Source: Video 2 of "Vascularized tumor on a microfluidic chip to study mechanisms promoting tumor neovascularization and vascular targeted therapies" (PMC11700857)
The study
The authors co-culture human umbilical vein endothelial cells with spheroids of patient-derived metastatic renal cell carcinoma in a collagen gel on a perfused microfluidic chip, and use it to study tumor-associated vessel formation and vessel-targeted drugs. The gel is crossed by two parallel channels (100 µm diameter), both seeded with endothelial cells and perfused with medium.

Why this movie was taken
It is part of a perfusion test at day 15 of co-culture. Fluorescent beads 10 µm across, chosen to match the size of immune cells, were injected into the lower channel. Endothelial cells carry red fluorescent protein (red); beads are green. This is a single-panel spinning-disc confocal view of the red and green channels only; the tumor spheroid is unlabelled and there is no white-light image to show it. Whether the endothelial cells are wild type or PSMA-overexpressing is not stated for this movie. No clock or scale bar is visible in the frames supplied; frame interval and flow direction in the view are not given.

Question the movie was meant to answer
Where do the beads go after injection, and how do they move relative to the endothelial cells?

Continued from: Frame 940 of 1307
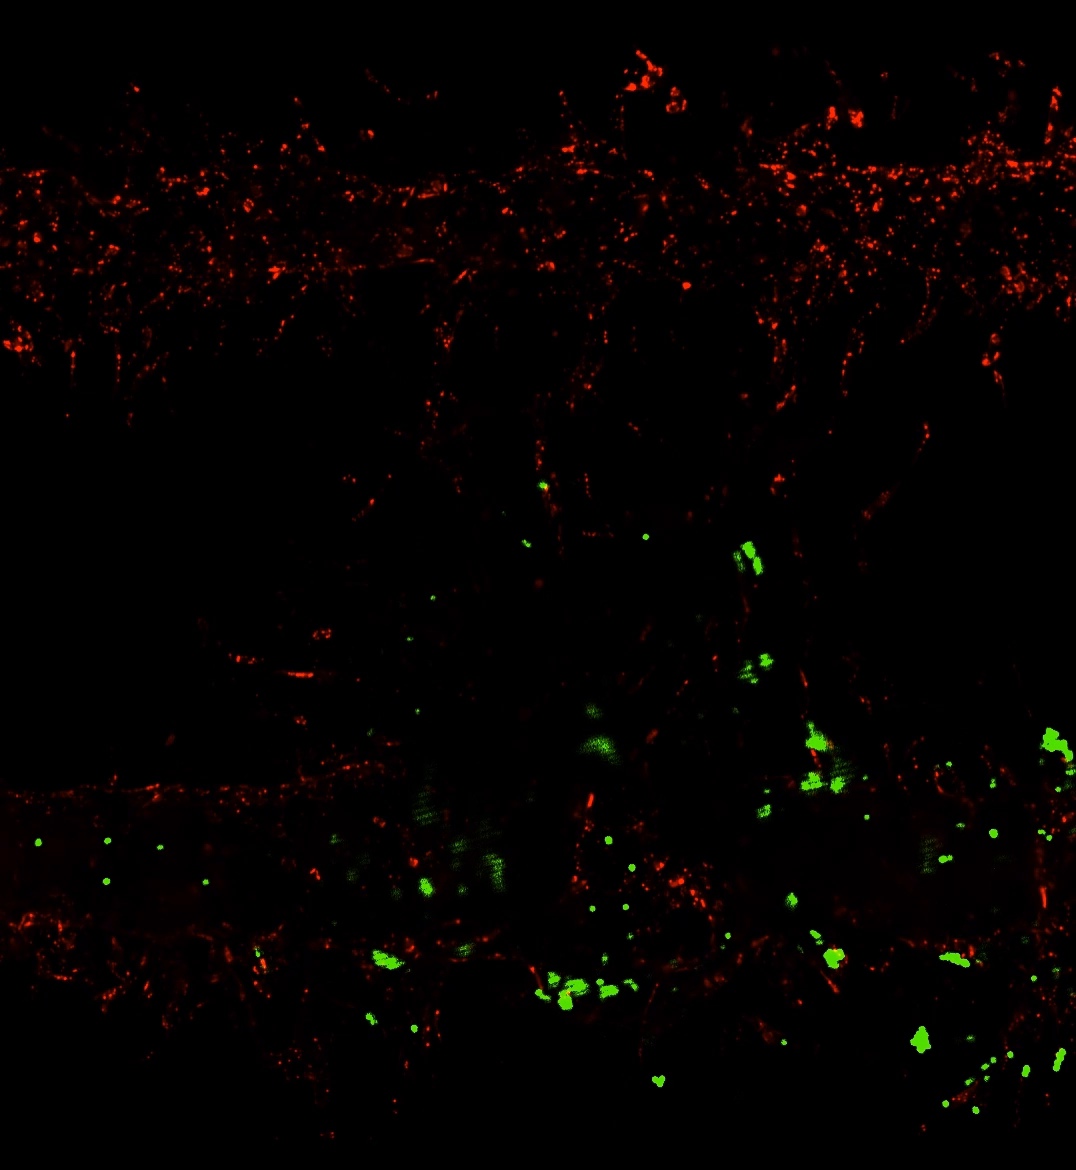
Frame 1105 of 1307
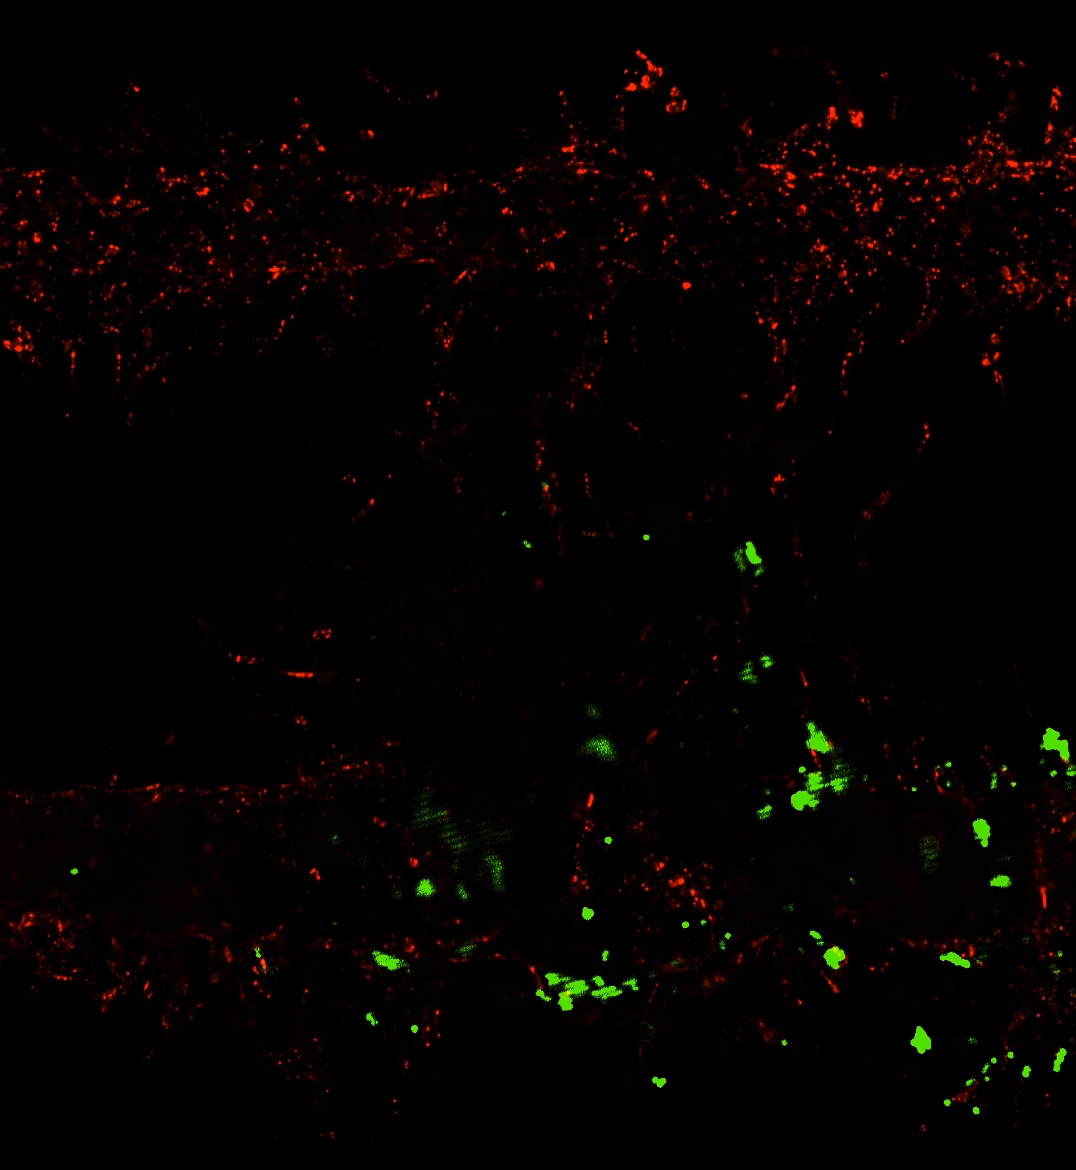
The clogged sprout is now filling backward from its mouth. Beads add to the base of the sprout foot midway through the interval and stay, then a larger clump reaches the lumen side of the pile at the end, though it could still pass by. Deeper clumps along this branch hardly grow, so the plug probably screens out new beads while residual fluid seepage and near-wall drag keep pressing aggregates against it.

The lower channel clears its wave of single beads, then carries clumps again: small ones appear around the midway endothelial cluster and two large ones upstream of the sprout foot. The clump I described as staying near that cluster left early, so its arrest was temporary. Beads also gather briefly at the outer-wall row, then thin out.

The string of four beads within the tumor's outline has gone, as expected for slow passage through an open path, although its outlet is unseen. The upper channel carries only occasional beads and retains none. One there moves back briefly near frame 973, as deposits shift. Another re-enters from the downstream end near frame 1066 and soon turns back, so brief reversals still interrupt the flow.

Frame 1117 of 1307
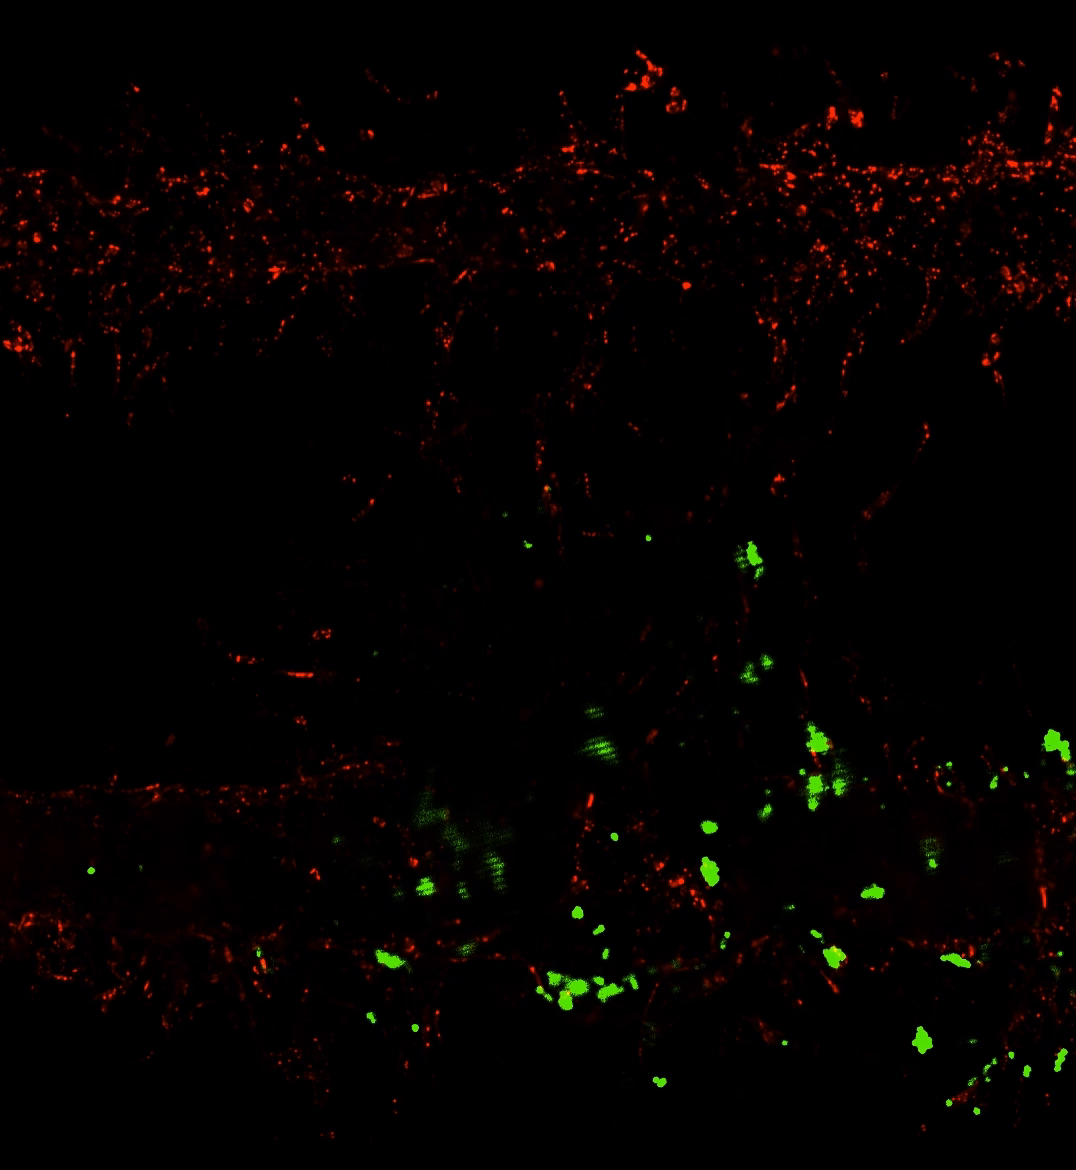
Flow in the lower channel strips the newest deposit from the clogged sprout, so the backward filling I described was partly temporary. The clump on the lumen side of the sprout foot eases off slowly, then moves faster toward the midway endothelial cluster, leaving the older pile in place. Weak contact and near-wall drag would explain the slow start.

The two clumps upstream travel the same way at different speeds. The larger one speeds up and nearly catches the freed clump beside the cluster, while the smaller falls behind, as expected if their paths cross faster and slower layers of laminar flow. A pair of beads creeps past the cluster along the outer-wall side, showing a passable route there.

In the upper channel, probably one bead appears at successive points in that same direction and then is gone. Its steps shorten slightly while the lower channel's large clump speeds up, so the clump's gain more probably reflects its path across the lumen than a rise in flow shared by both channels. The deposits around the tumor hold, and the RFP signal remains static.

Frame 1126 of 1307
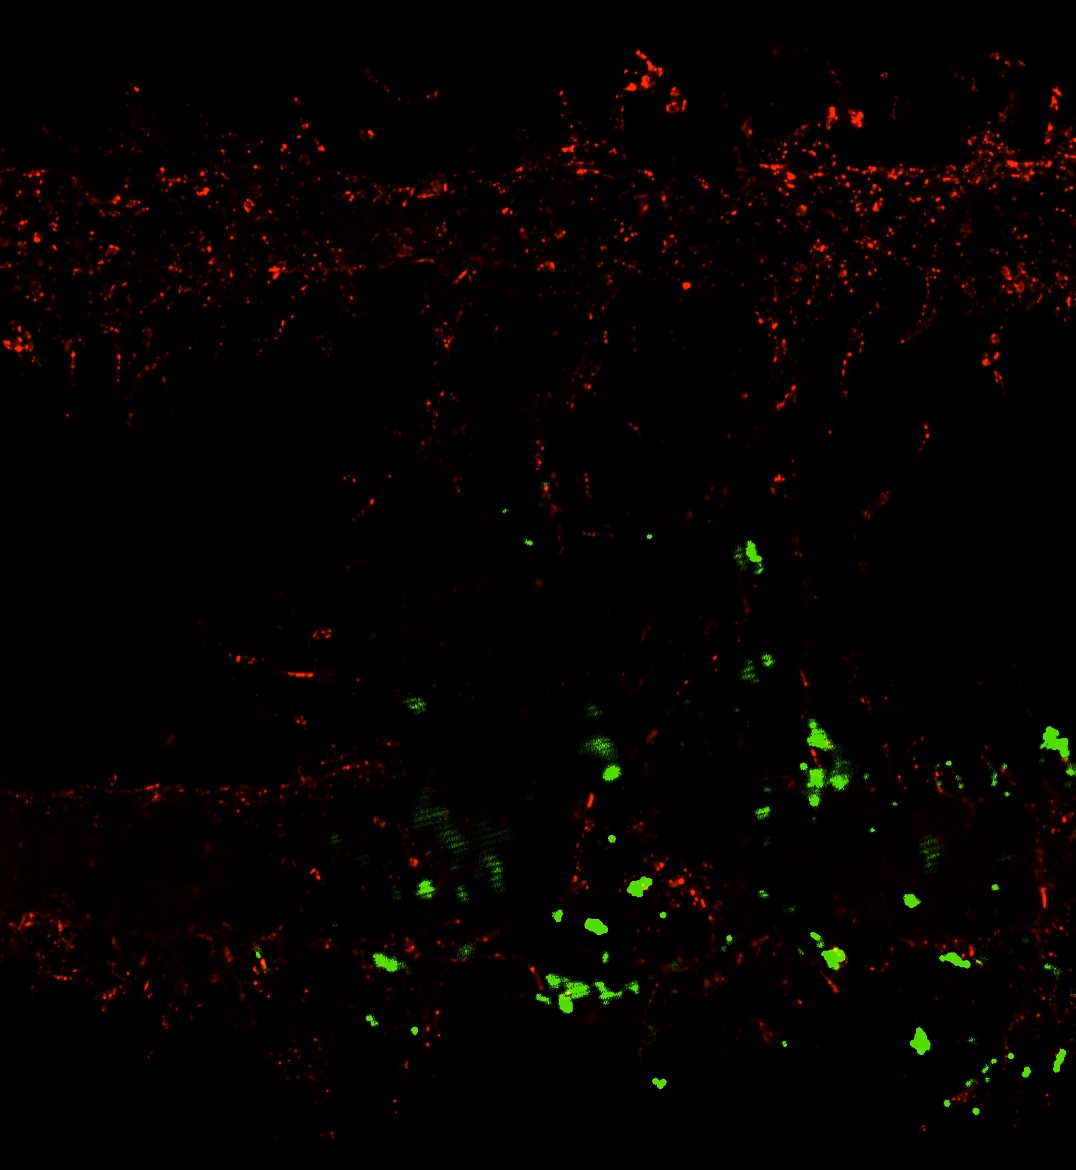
Flow around the midway endothelial cluster now splits its load, with clumps reaching both sides of the lower channel. The small clump freed from the sprout foot creeps past the cluster, then shifts abruptly toward the gel-facing side, ending beside the blurred pair of lodged beads. It may be drawn toward that branch's mouth, although it could still be carried past. The larger clump overtakes it; afterwards a similar clump lies just above the outer-wall row, probably the same one turned aside. The clump that had fallen behind catches up to the cluster, and another enters upstream along the same route. These diverging paths fit a partial obstruction where the tumor overlaps the channel, with passable lumen on either side.

The last displacement is about three times longer for the small clump and longer for the larger one, just as lodged deposits in separate branches change shape and a blurred clump appears within the tumor's outline. Similar shifts elsewhere accompanied reversals in the upper channel, so a pressure pulse is the likelier cause. The upper channel is empty, so this cannot be checked here, and a recording gap remains possible. The RFP signal remains static.

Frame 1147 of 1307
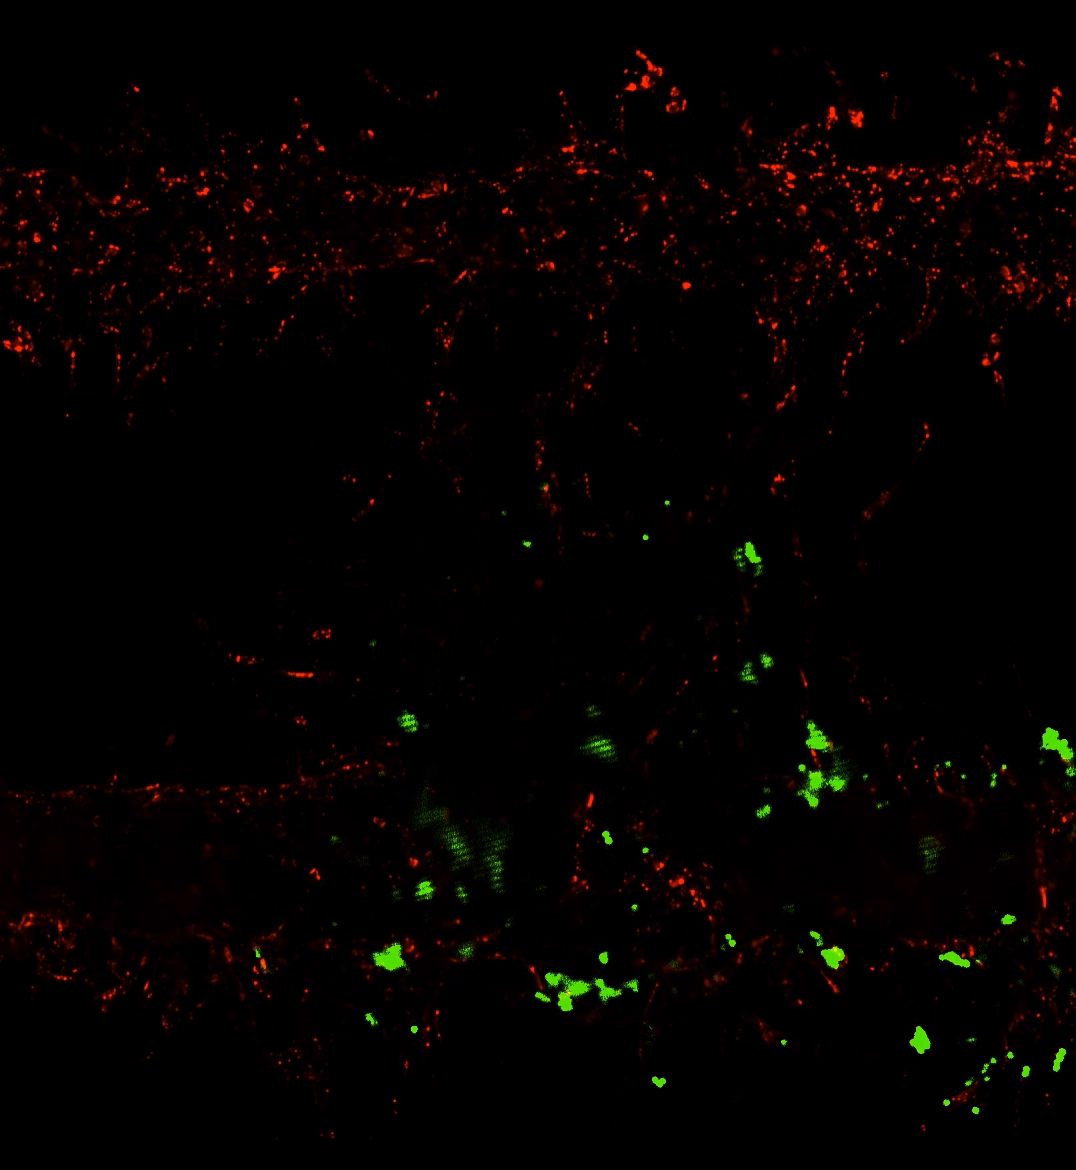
The outer wall of the lower channel captures a clump from the stream, showing directly how a trap grows. One clump passes the midway endothelial cluster, drifts steadily toward that wall and merges with the deposit lodged further downstream, which ends clearly larger. Flow probably brings aggregates close to the wall there, where contact with beads already held is enough to stop them.

On the gel-facing side, the clump beside the blurred lodged pair does not enter that branch, as I had suggested it might. It slips past and creeps downstream and back toward the channel, slowing and fading, probably as it leaves the focal plane. Flow into that branch therefore seems too weak to draw it in.

The upstream clumps have gone, leaving mostly single beads around the midway cluster. Further downstream, within the tumor's outline, a blurred bead or small clump dims, then brightens while edging toward the channel, consistent with slow movement in depth. The other traps hold, the upper channel looks empty, and the RFP signal remains static.

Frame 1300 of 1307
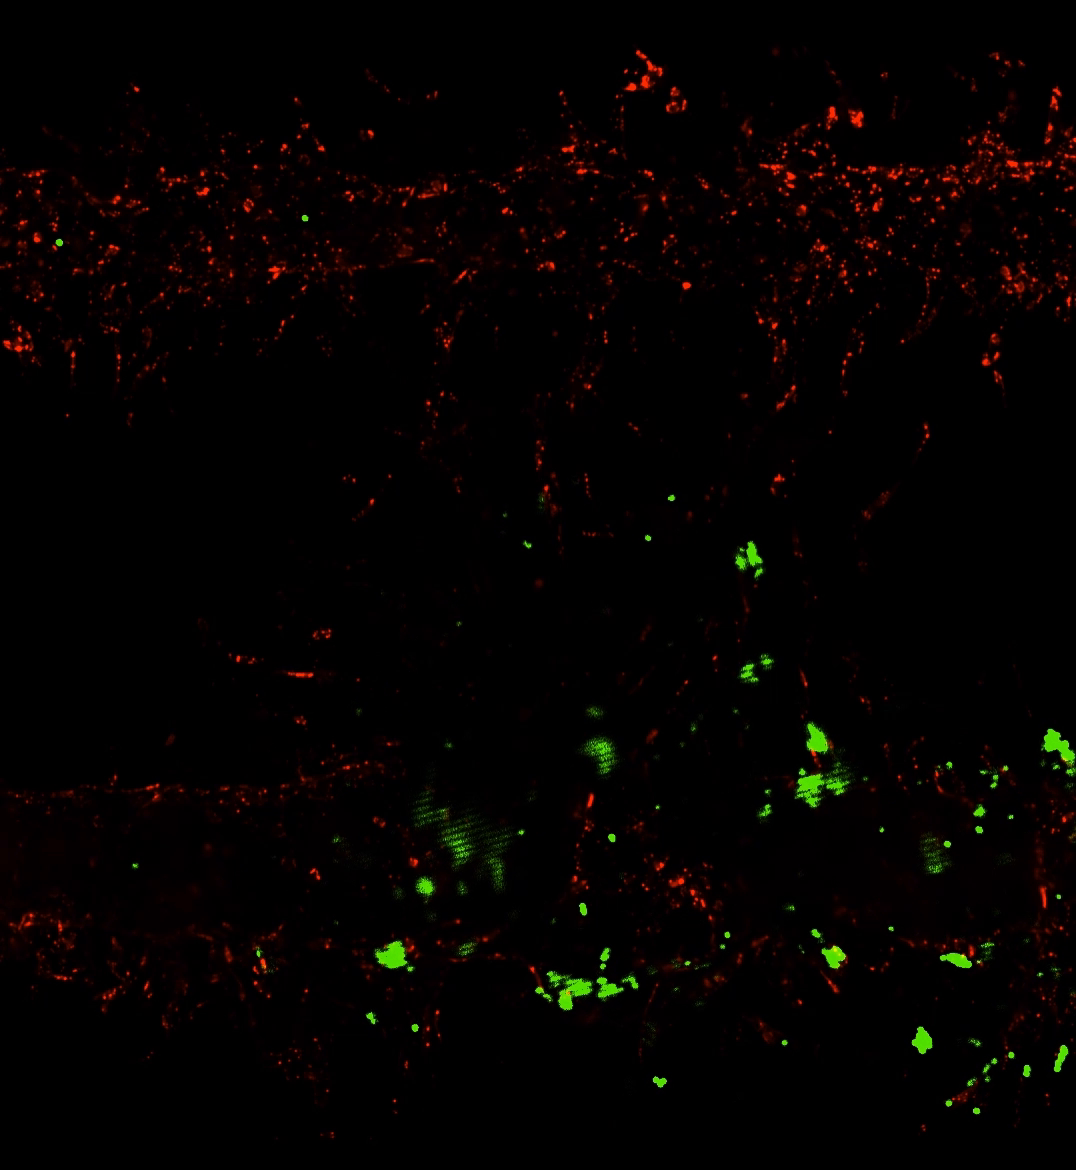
The network ends as it has worked throughout, with wide lumens passing beads while narrow or slow-flow sites hold them. After looking empty, the upper channel receives another pulse of up to seven or eight beads at once, and none lodges. Near frame 1261 all of them surge back together toward the inlet before flowing out, and a lone bead does the same near frame 1222. Deposits in separate branches shift at both moments, so pressure pulses still reach trapped and free beads alike.

In the lower channel, a bead just past the midway endothelial cluster keeps its place while a clump appears beside it and moves on, so this site is probably sheltered from the main stream. Another bead arrives further downstream and stays beside the blurred deposit. The blurred pair at the tumor stretches, then becomes larger, probably by catching a bead, although a focus change could look similar. The sprout-foot pile fills in slightly.

The blurred clump within the tumor's outline, or one like it, appears further from the channel, then a smaller one lies near its old position, and later neither remains. That weakens my reading of steady drift and suggests back-and-forth or intermittent movement. No bead has been followed from channel to channel, and the static RFP signal cannot reveal remodelling.

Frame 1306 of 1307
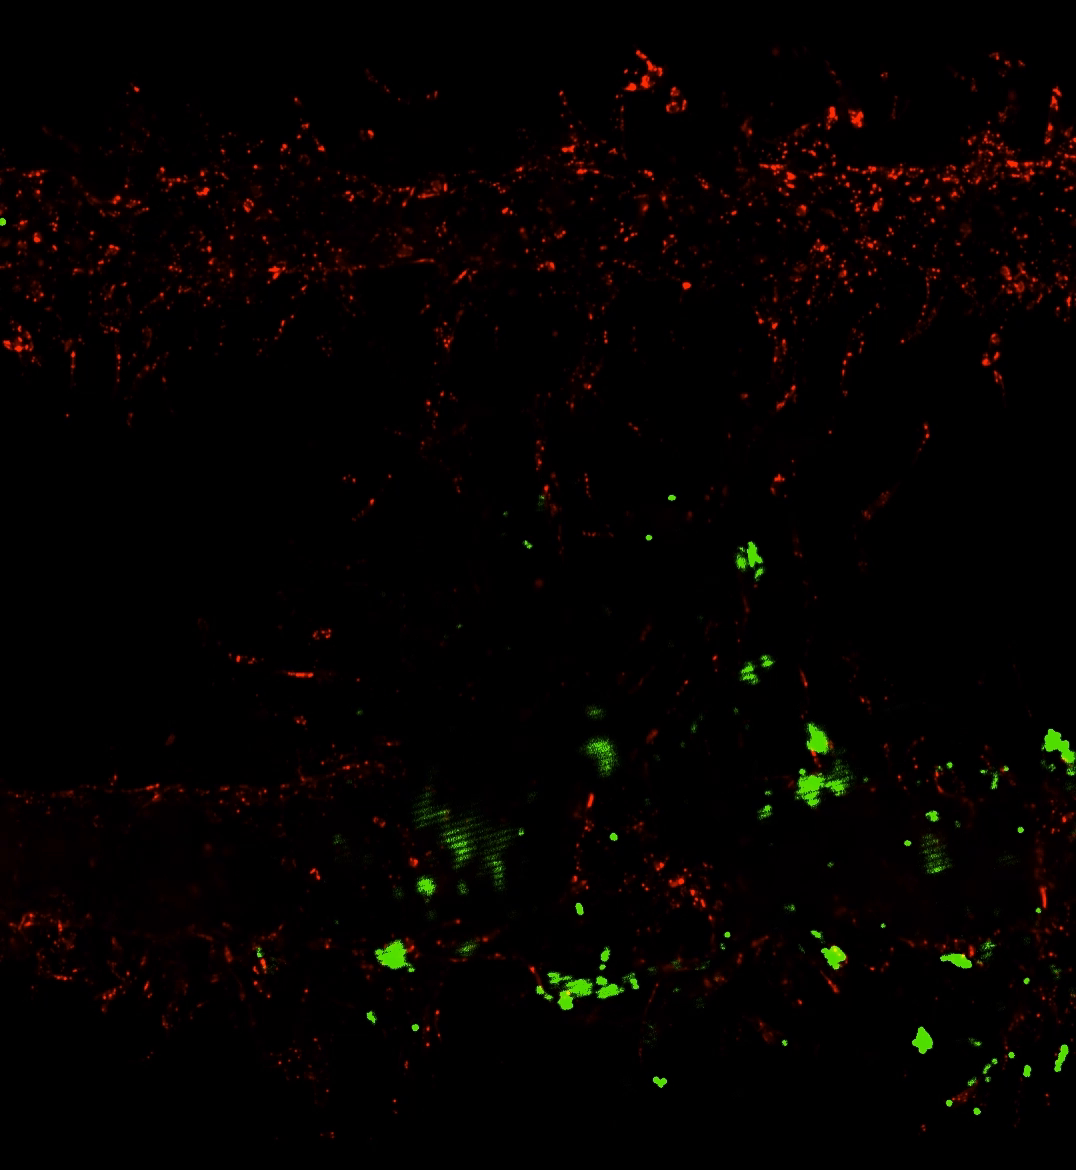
The lower channel ends the movie with its stream layered by speed, the signature of laminar flow. Upstream of the sprout foot, a small pair of beads creeps about 75 µm downstream close to the gel-facing wall. Single beads deeper in the lumen travel about one and a half times as fast, one covering some 120 µm in the same time, so it draws past the pair. Drag at the endothelial wall explains the difference and probably also why aggregates near walls are the ones caught.

In the upper channel, a bead keeps nearly the same line across the lumen as it runs to the outlet end, several times faster than those beads, while the one ahead of it has left. This supports shared flow direction, an open lumen and no retention there.

The sprout-foot pile, deep clumps and outer-wall row hold, as does the bead just past the midway cluster. The route between channels therefore remains unproven, and the static RFP signal says nothing about remodelling.

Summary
Human umbilical vein endothelial cells have lined two parallel channels and sent chains of cells into the collagen between them. The companion white-light movie of this field shows the spheroid, about 1 mm across, between the channels and overlapping the middle of the lower one. Flow sorts beads by how open each path is. One bead is present at frame 1. By frame 166 beads occupy the lower channel, the sprout foot on its gel-facing wall and sites within the tumor's outline. By frame 568 clumps have lodged at the sprout foot, along the tumor's edge and at the outer wall, and most persist to frame 1306.

The lower channel keeps passing beads and clumps around the midway endothelial cluster (frames 1117–1147), where the tumor probably obstructs it partly. Near-wall beads move slowest, as expected in laminar flow, and traps grow by catching aggregates: an outer-wall deposit enlarges between frames 1126 and 1147. The upper channel carries intermittent pulses of single beads from frame 163 and visibly retains none. Its flow runs the same way as the lower channel's but repeatedly stalls or reverses for a few frames. The unchanging RFP pattern cannot reveal remodelling.

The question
The movie answers partly. Most beads stay in the lower channel, flowing through its lumen or lodging along its walls and at the sprout foot. Others reach the tumor's edge and outline, often beside endothelial strands. Two are there by about frame 20, long before the first upper-channel bead, so they probably came from the lower channel. Some later ones creep smoothly toward the lower channel (frames 436–472 and 688–721, about 90 µm in 30 frames in the second case), which suggests slow perfusion in or on the tumor.

Upper-channel beads mostly appear first at its upstream end, which favours entry outside the view; no bead was followed from one channel to the other. A flat view cannot separate vessels inside the tumor from those on its surface, and sparse RFP cannot always place beads inside a lumen.

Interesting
1. Upper-channel beads move back together near frames 424, 580, 622, 817, 847, 916–922 and 1261, and most of these reversals coincide with shifts of deposits lodged in separate branches. Pressure pulses linking the network are likely; their source is unknown. At frames 547–553 beads nearer the inlet back up while those further along creep forward, so fluid may enter between them through sprouts, or soft walls may flex. Pressure sensors at every port and faster imaging with fluorescent dextran would separate these.

2. Single beads creep or hold within the tumor's outline, some away from obvious RFP. They could be in unlabelled vessels or in matrix after escaping through wall gaps; smooth gliding favours vessels for the moving ones. Confocal stacks with VE-cadherin and collagen IV staining, plus injection into a gel without sprouts, would test this.

3. The upper channel retains no visible beads, whereas the lower accumulates many. Upstream filtering of aggregates, faster flow or a less adhesive lining could explain this. The contrast is clear but confounded by the lower channel's larger load and its overlap with the tumor. Swapping the injected channel, matching bead dose and measuring wall shear would test it.

